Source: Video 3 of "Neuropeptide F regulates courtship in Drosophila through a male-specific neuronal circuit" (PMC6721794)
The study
The authors use genetics, anatomy, behaviour and calcium imaging to ask how a small male-specific cluster of NPF-producing brain neurons (NPFM) relates to P1 neurons, a male-specific cluster regarded as the courtship decision centre.

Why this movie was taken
It tests for a functional link between the two cell groups. A dissected male brain (UAS-GCaMP3, LexAop-P2X2/R71G01-LexA; npf-Gal4/+) carries the ATP-gated cation channel P2X2 in P1 neurons and a few others, and the calcium indicator GCaMP3 in NPF neurons. The field is in the region of the NPFM cell bodies. Fluorescence appears as a heat map (no colour key is printed; dark blue is presumably low). ATP (about 5 mM final) is added to the bath; a red "ATP" label marks application. Confocal imaging; per the methods, about 10 sections 1 µm apart per cycle, with 2 s intervals between cycles and at least 10 baseline cycles. No clock is printed; playback timing is uncertain. Scale bar 10 µm.

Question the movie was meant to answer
Does the GCaMP3 signal in NPFM neurons change when ATP is applied, and if so, how, when and in which cells?

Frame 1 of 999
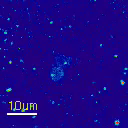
Two neighbouring NPF neurons, probably NPFM cells given the field, sit at rest in a dissected male brain before ATP arrives. Their GCaMP3 signal is only just above background: the lower soma, about 5 µm across, is dim but clearly outlined, and the one touching it is fainter still. GCaMP3 brightens when it binds calcium, so this fits low resting calcium, although the difference between the two could equally reflect indicator expression or focal depth. The compact bright specks scattered well beyond the somata are probably autofluorescent granules or debris, and their brightness should not be read as neuronal activity.

The P1 neurons are not visible, because they carry P2X2 rather than the indicator. The fly genome has no known P2X receptor gene, so bath ATP should open cation channels mainly in P1 and the few other R71G01 cells, depolarizing them. If those cells excite NPFM neurons, directly or through intermediates, voltage-gated channels should admit calcium and the somata should brighten. Inhibition could lower the signal, but such a dim baseline leaves little room to see that. Even a clear response would show functional coupling, not a direct synapse. No ATP label is present, so this is the baseline for what follows.

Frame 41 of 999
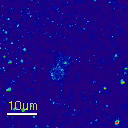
Both NPF neurons stay at rest: no ATP label has appeared, and GCaMP3 in the two somata only flickers around its starting level, with no sustained rise or fall. The lower cell remains the brighter of the pair. Any spontaneous firing is therefore too weak or too brief to raise somatic calcium detectably with this indicator and sampling rate, although small events could be lost in the noise.

The lower soma now looks more like a ring with a dim centre. GCaMP3 is largely kept out of the nucleus, and a fly neuron's nucleus fills much of its soma, so this is probably the thin cytoplasmic rim around it. The rim is not consistently clear from moment to moment, so noise or a slight focus shift explains it better than calcium moving within the cell. This steadiness gives a usable baseline: a response to ATP would have to exceed this flicker and persist.

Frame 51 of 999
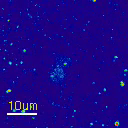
Both NPF neurons are still at rest, with no ATP label and no sustained change in GCaMP3 signal in either soma. The lower cell has lost its ring-like look and now appears filled and patchy, at about the same overall dimness. Its centre filling in is not good evidence of calcium entering the nucleus. The somata and the scattered specks have shifted together by roughly half a micrometre, and several specks changed brightness too, so the tissue has probably moved slightly and the optical sections now cut the cell at a different level. This supports the earlier suspicion that focus, rather than calcium, alters the rim.

The small bright spot on the fainter upper neuron also flickers without its soma following, so it is not a cell-wide calcium response. A real response to P1 activation should raise the signal across a soma's cytoplasm and outlast these shifts.

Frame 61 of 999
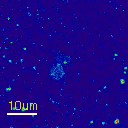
Both NPF neurons remain at rest, with no ATP label and no GCaMP3 change in either soma beyond the earlier flicker. The lower cell's signal looks slightly more even and its edge better defined, but it is no brighter overall. The somata and surrounding specks have again moved together by about half a micrometre, so this fits slight tissue movement or refocusing better than a calcium rise.

The bright spot on the upper neuron and a weaker one at the edge of the lower neuron travel with their cells. They are therefore fixed in the tissue rather than detector noise, probably granules in or against the somata, and neither is accompanied by brightening of the surrounding cytoplasm. The pair thus still shows no sign of spontaneous activity strong enough to detect, and the baseline holds despite the movement.

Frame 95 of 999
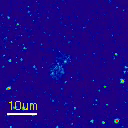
Both NPF neurons are still at rest. No ATP label has appeared, and GCaMP3 in the two somata ends the interval about as dim as it began, with the lower cell still the brighter. The granule-like spot on the upper neuron is weaker now, and the one at the edge of the lower neuron brightened and faded on the way here. Neither change spread through the surrounding cytoplasm, and specks far from the cells fluctuated just as much, so these are not calcium events.

With P2X2 presumably still closed in the P1 and other R71G01 cells, the NPF neurons show no detectable sign of being driven by ongoing circuit activity. That does not prove they are electrically silent, since sparse spikes may raise somatic calcium too little for GCaMP3 to report. Some neighbouring movie frames look identical, so each imaging cycle is probably held for several frames, and this baseline contains fewer independent measurements than the frame count suggests.

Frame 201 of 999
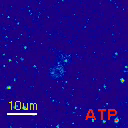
ATP has only just been added to the bath: its label appears with this image, so the two NPF neurons have been under baseline conditions until now. Neither soma shows a sustained rise. The lower cell looks ring-like again and has faded slowly by roughly a tenth since the start, while the upper cell has not. That fade began well before ATP, so it is not inhibition by P1 neurons; bleaching or slow refocusing is more likely.

A lag should now be expected even if P1 activity excites these cells. ATP must mix into the bath and diffuse through the tissue before it opens P2X2, and the P1 and other R71G01 neurons must then depolarize and drive any downstream circuit. Once ATP binds, P2X2 itself opens within milliseconds, so delivery and circuit recruitment would probably set the delay. A later rise would still need a control without P2X2, because ATP or the adenosine formed from it could act on native receptors.

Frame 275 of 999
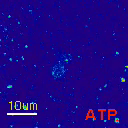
Neither NPF neuron has yet responded to ATP. GCaMP3 in both somata stays within the baseline flicker, and the lower cell's slow fade continues no faster than it did before ATP, which argues against inhibition. The granule-like spots on the two cells still vary in brightness without the surrounding cytoplasm following. Cells and specks have drifted together by less than half a micrometre, too little to hide a strong calcium rise.

About 15 images have passed since ATP was added. If each is one imaging cycle, the quiet has lasted roughly half a minute or more. This argues against ATP acting immediately on the NPF somata, but cannot yet separate slow delivery from weak coupling. ATP may still be diffusing toward the P1 and other R71G01 neurons, or these may already be depolarized without driving the NPF neurons enough to admit detectable calcium. P1 activity itself is unseen here.

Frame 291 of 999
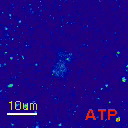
Neither NPF neuron yet shows a clear calcium response to ATP. The upper soma has become slightly easier to see, and the centre of the lower one has filled in and looks more even, but GCaMP3 in both remains close to baseline. Cells and specks have moved together by about half a micrometre, and the lower soma's outline has changed too. A slightly different optical section through the cytoplasm and nucleus therefore explains this at least as well as calcium entry.

A weak early rise cannot be excluded, since the change involves the body of each soma rather than only its granule-like spots. The spot at the edge of the lower neuron brightens and fades again without the soma following. The interval seems to contain only about four distinct images, too few to establish a trend. If P1 and other R71G01 neurons are starting to drive the NPF cells, the signal should keep climbing across the somata while the surrounding specks do not.

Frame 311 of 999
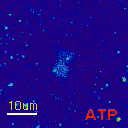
Calcium is probably beginning to rise in both NPF neurons, most clearly in the lower one. Its GCaMP3 signal climbs in small steps across the whole soma and now modestly exceeds the baseline flicker, while the upper soma brightens less. The surrounding specks show no matching overall increase, so the rise is confined to the cells. The lower soma also looks rounder and fuller, so a focus shift may still contribute, but it does not easily explain the sustained climb. The faint change at the last note now looks more likely to have been the start of this response.

The likely sequence is that ATP opens P2X2 in P1 and other R71G01 neurons, whose activity then depolarizes the NPF cells and admits calcium through voltage-gated channels. The gradual onset would fit ATP slowly reaching more of those neurons, or calcium building up during repeated firing. It cannot distinguish direct from indirect input.

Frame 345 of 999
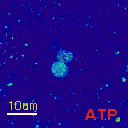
Both NPF neurons are now responding after ATP: calcium rises throughout the lower soma and, from a fainter start, throughout the upper one. GCaMP3 climbs in nearly every successive image in both cells, and the upper cell's signal about doubles over the interval, so the two are rising together rather than one after the other. The surrounding specks show no matching rise and the somata hardly move, so focus can no longer explain the change, which strengthens the earlier tentative reading.

A climb over several imaging cycles is too slow for a single spike, and probably reflects calcium accumulating during sustained depolarization or repeated firing. GCaMP3 binds calcium cooperatively (PMC4630588), so part of the steepening may come from the indicator. The upper cell's smaller signal could mean weaker drive, lower expression or a less favourable focal depth; the shared time course would fit a common input.

Excitation by P1 or other R71G01 neurons remains the likely cause. However, P2X2 itself passes calcium, so any R71G01 expression in these NPF cells could let ATP act on them directly.

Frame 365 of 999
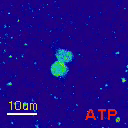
Both NPF neurons are still accumulating calcium, and the upper one is narrowing the gap. The lower cell's GCaMP3 signal climbs steeply over the first few images and then levels at the end, while the upper cell's climbs in every image and gains most in the last two. The surrounding specks show no matching increase. Sustained drive from P1 or other R71G01 neurons to both cells would fit this, and since both are rising through the same images, the upper cell's smaller signal need not mean that it was excited later.

The lower cell's slowing may mean that calcium entry is nearing balance with pumping and buffering, but too few images support a plateau, and the heat map may compress its brightest levels. Its edge is now brighter than its centre, as expected if cytoplasmic GCaMP3 surrounds a nucleus that largely excludes it. Calcium entering across the membrane could add to this, but a slight focus shift could too. Somatic calcium shows that the cells are activated, not that they are releasing NPF.

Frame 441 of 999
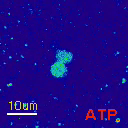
Calcium in both NPF neurons has peaked and begun to fall, so removal now outpaces entry. The lower cell's GCaMP3 signal rises a little further early in the interval and then declines in small steps across the soma. The upper cell reaches its peak over nearly the same images and declines alongside it, by a comparable share of its rise. Both end well above baseline. A faint patch just beyond the upper soma, probably a neurite or an out-of-focus third NPF cell, is also brightest around this peak and dims slightly with them, so the activity may extend past the two obvious somata.

The surrounding specks fade much less than the cells, so bleaching or the slight tissue drift is unlikely to explain the fall. GCaMP3 releases calcium in well under a second (PMC4630588), faster than a decline over several imaging cycles, which points to falling calcium itself. The shared turn suggests a common cause: drive from P1 and other R71G01 neurons may be weakening as P2X2 desensitizes, those neurons enter depolarization block, or local ATP is diluted or broken down. Calcium-channel inactivation in the NPF cells could also contribute. The persisting ATP label does not reveal the concentration in the tissue.

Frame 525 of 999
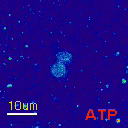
Calcium keeps falling in both NPF neurons, so the response to ATP is winding down. GCaMP3 drops steadily across both somata, and each cell's displayed signal roughly halves over the interval, with no pause in either. The two somata end closer in brightness, both still clearly above their resting level. Their outlines persist and the specks do not fade together, so loss of focus or bleaching explains this poorly.

A gradual, parallel fall in both cells suggests a shared cause, probably weakening drive from P1 and other R71G01 neurons, with pumps and exchangers in each NPF cell clearing calcium faster than it enters. Slow clearance after input stops would look similar, as would fading P2X2 current if these cells carry the channel themselves. The lower cell's larger fall mainly reflects its higher peak, and GCaMP3's cooperativity may exaggerate it.

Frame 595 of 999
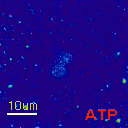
Both NPF neurons keep clearing calcium, and the lower one is now back near its level just before ATP. Its GCaMP3 signal falls in small steps across the whole soma, leaving a dim body much as in the baseline. The upper cell dims in parallel. Surrounding specks persist without a common fade that could account for this, although slight focus changes may add to the patchiness.

The two somata are now close in brightness, whereas the upper cell was clearly the fainter at rest, and the upper cell still stands visibly above its own resting level. It may therefore retain more of its response, as slower calcium clearance or more lasting drive would produce. The comparison is uncertain, because the lower cell's baseline was already fading before ATP.

The response is thus a transient that fades while the ATP label stays on. The near-return to baseline shows that calcium handling in the lower cell still works, arguing against lasting calcium overload from damage. It does not reveal whether P1 activity, P2X2 current or the NPF cells' own calcium entry declined first.

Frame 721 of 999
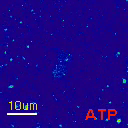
The upper NPF neuron has now returned to its resting GCaMP3 level, while the lower one has dropped below the level it held just before ATP. The upper cell's cytoplasm fades gradually until little stands out beyond the granule-like spots. The lower cell passes its pre-ATP level early in the interval and keeps dimming, ending roughly a third below it. The active calcium transient is therefore over in both cells.

The lower cell's undershoot need not mean calcium below rest. Its signal was already fading slowly before ATP, and several specks also dim here, so bleaching or focus probably accounts for part of it. A real fall is possible too: millimolar ATP binds calcium and magnesium and could lower free calcium in the bath, and a strongly driven neuron may hyperpolarize afterwards. Pumps and exchangers have probably cleared the remaining response calcium, with little new entry. P2X2 can desensitize slowly during ATP application (PMC5979340), so a fading channel current is plausible but not the only cause. Without a second ATP pulse, the movie cannot show whether these cells remain excitable.

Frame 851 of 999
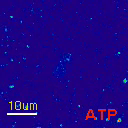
Both NPF neurons stay quiet after their single calcium transient. With the ATP label still on, neither soma shows a second rise or repeated oscillation. GCaMP3 keeps fading slowly in both, and the upper cell has now also slipped below its resting level, leaving faint cytoplasm around its persistent granule-like spots. Renewed drive from P1 or other R71G01 neurons, if any, is therefore too weak to raise somatic calcium detectably. This fits P2X2 desensitization or ATP loss, but the movie cannot tell them apart.

The continued loss looks less like the tail of calcium clearance, because both cells pass through their resting levels without levelling off. Many specks also weaken, so bleaching or a slow focus change is a likely contributor. Calcium below rest, through chelation by ATP or after-inhibition, remains possible but is not shown. The lower cell is now only slightly the brighter.

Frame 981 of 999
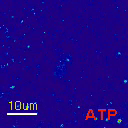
Both NPF neurons remain quiet, with no second calcium rise while the ATP label stays on. GCaMP3 in the two somata flickers around a very slow further fade, and both stay well below the levels they held before ATP. The lasting loss is therefore real in the signal, but many specks are fading too, so it cannot be read simply as calcium held below rest.

The pair's whole response to ATP is one slow transient, delayed after application, larger in the lower cell, shared in time by both, and over well before the end. This fits excitation by P1 or other R71G01 neurons, followed by fading drive and calcium clearance. The long quiet also argues against slow, ATP-induced damage steadily raising calcium in these cells. It cannot show whether the input is direct, whether NPF was released, or whether ATP would act without P2X2. Those questions need synaptic block, a release assay and a control lacking P2X2.

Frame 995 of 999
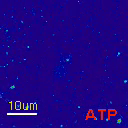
Both NPF neurons end the movie quiet, with no renewed calcium rise under the ATP label and a GCaMP3 signal less than half as far above background, on the display scale, as just before ATP. The upper soma looks slightly clearer around its granule-like spot and the lower soma slightly fainter, but both changes are within the flicker. The largest changes are in specks well away from the cells, which brighten and fade individually, as expected from noise or small focus shifts rather than activity in the NPF neurons.

The interval adds only about three distinct images, so it extends the quiet period without explaining it. P1 and other R71G01 neurons may have stopped driving these cells, or may still be weakly active without raising somatic calcium detectably. The persistence of faint somata shows that the cells and some indicator are still there, but not that the cells could respond again; a second stimulus would be needed to test that.

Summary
P1 and a few other R71G01 neurons carry P2X2, so bath ATP should depolarize them. If they excite NPF neurons, directly or through other cells, calcium should enter and GCaMP3 should brighten. Two adjoining NPF somata, probably NPFM, stayed dim throughout the baseline (frames 1-199), the brighter one fading slowly. The ATP label appeared at frame 201. Both cells began to rise at about frame 295, climbed together, peaked at about 370-405 and then declined together, the initially brighter cell reaching the higher peak. A faint patch beside its neighbour brightened in parallel. The brighter cell was back at its pre-ATP level by about 605 and its neighbour by about 690; no second rise followed.

Pumps and exchangers probably cleared calcium as drive faded, through P2X2 desensitization, depolarization block or ATP loss. Both cells ended below their pre-ATP signal, partly perhaps from bleaching or focus. Each image is held for about five frames. If each is one imaging cycle, with the stated 2 s interval, the lag was about 19 cycles, or roughly 40 s or more, and the peak came about 35 cycles after ATP.

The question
Yes: GCaMP3 signal rises after ATP in both visible NPF neurons, after a delay, and falls back while the label remains. Frames 1-199 show rest; 201-275 show the lag; 295-365 the rise; 441-721 the decline; 851-995 the quiet afterwards. The response fills the somata, while surrounding specks do not rise with it, so focus or bleaching cannot explain it.

The movie answers whether, how and roughly when the signal changes clearly for these two cells, but tests functional coupling only partly. It supports excitation by P1 or other R71G01 neurons, but lacks a no-P2X2 control and shows neither P1 activity, a direct synapse, nor NPF release. The paper's Video 4, with the two expression systems swapped, shows a similarly delayed rise in two NPF somata, while fainter neighbouring cell bodies hardly change. That makes a peculiarity of one preparation less likely, but it is not a no-P2X2 control either.

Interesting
1. The two NPF neurons rise, peak and turn down almost together despite unequal amplitudes. A common input, or ATP arriving at both at once, would do this; the amplitude difference may reflect drive, expression or depth. I am confident of the shared onset, and not of small differences, because the colour scale is uncalibrated and GCaMP3 is cooperative. In Video 4 the initially brighter cell clearly rises and falls before its neighbour, so synchrony may not be a fixed property. Paired recordings, or faster imaging with a co-expressed reference fluorophore, would test this.

2. Calcium recovers although the ATP label persists. The NPF neurons may respond mainly to a change in P1 drive, or the drive itself may fade. I am confident of the recovery, not its mechanism. Imaging P1 and NPF neurons together, giving repeated ATP pulses, and substituting optogenetic P1 activation would separate these.

3. Both somata end with less than half of their pre-ATP signal above background on the display scale. Calcium could have fallen below rest through after-inhibition, or through chelation by millimolar ATP. I am confident of the loss but not of its cause, because the brighter cell was already fading before ATP and many specks also dim. Mock-ATP imaging, calcium-balanced ATP and a calcium-insensitive reference would test this.

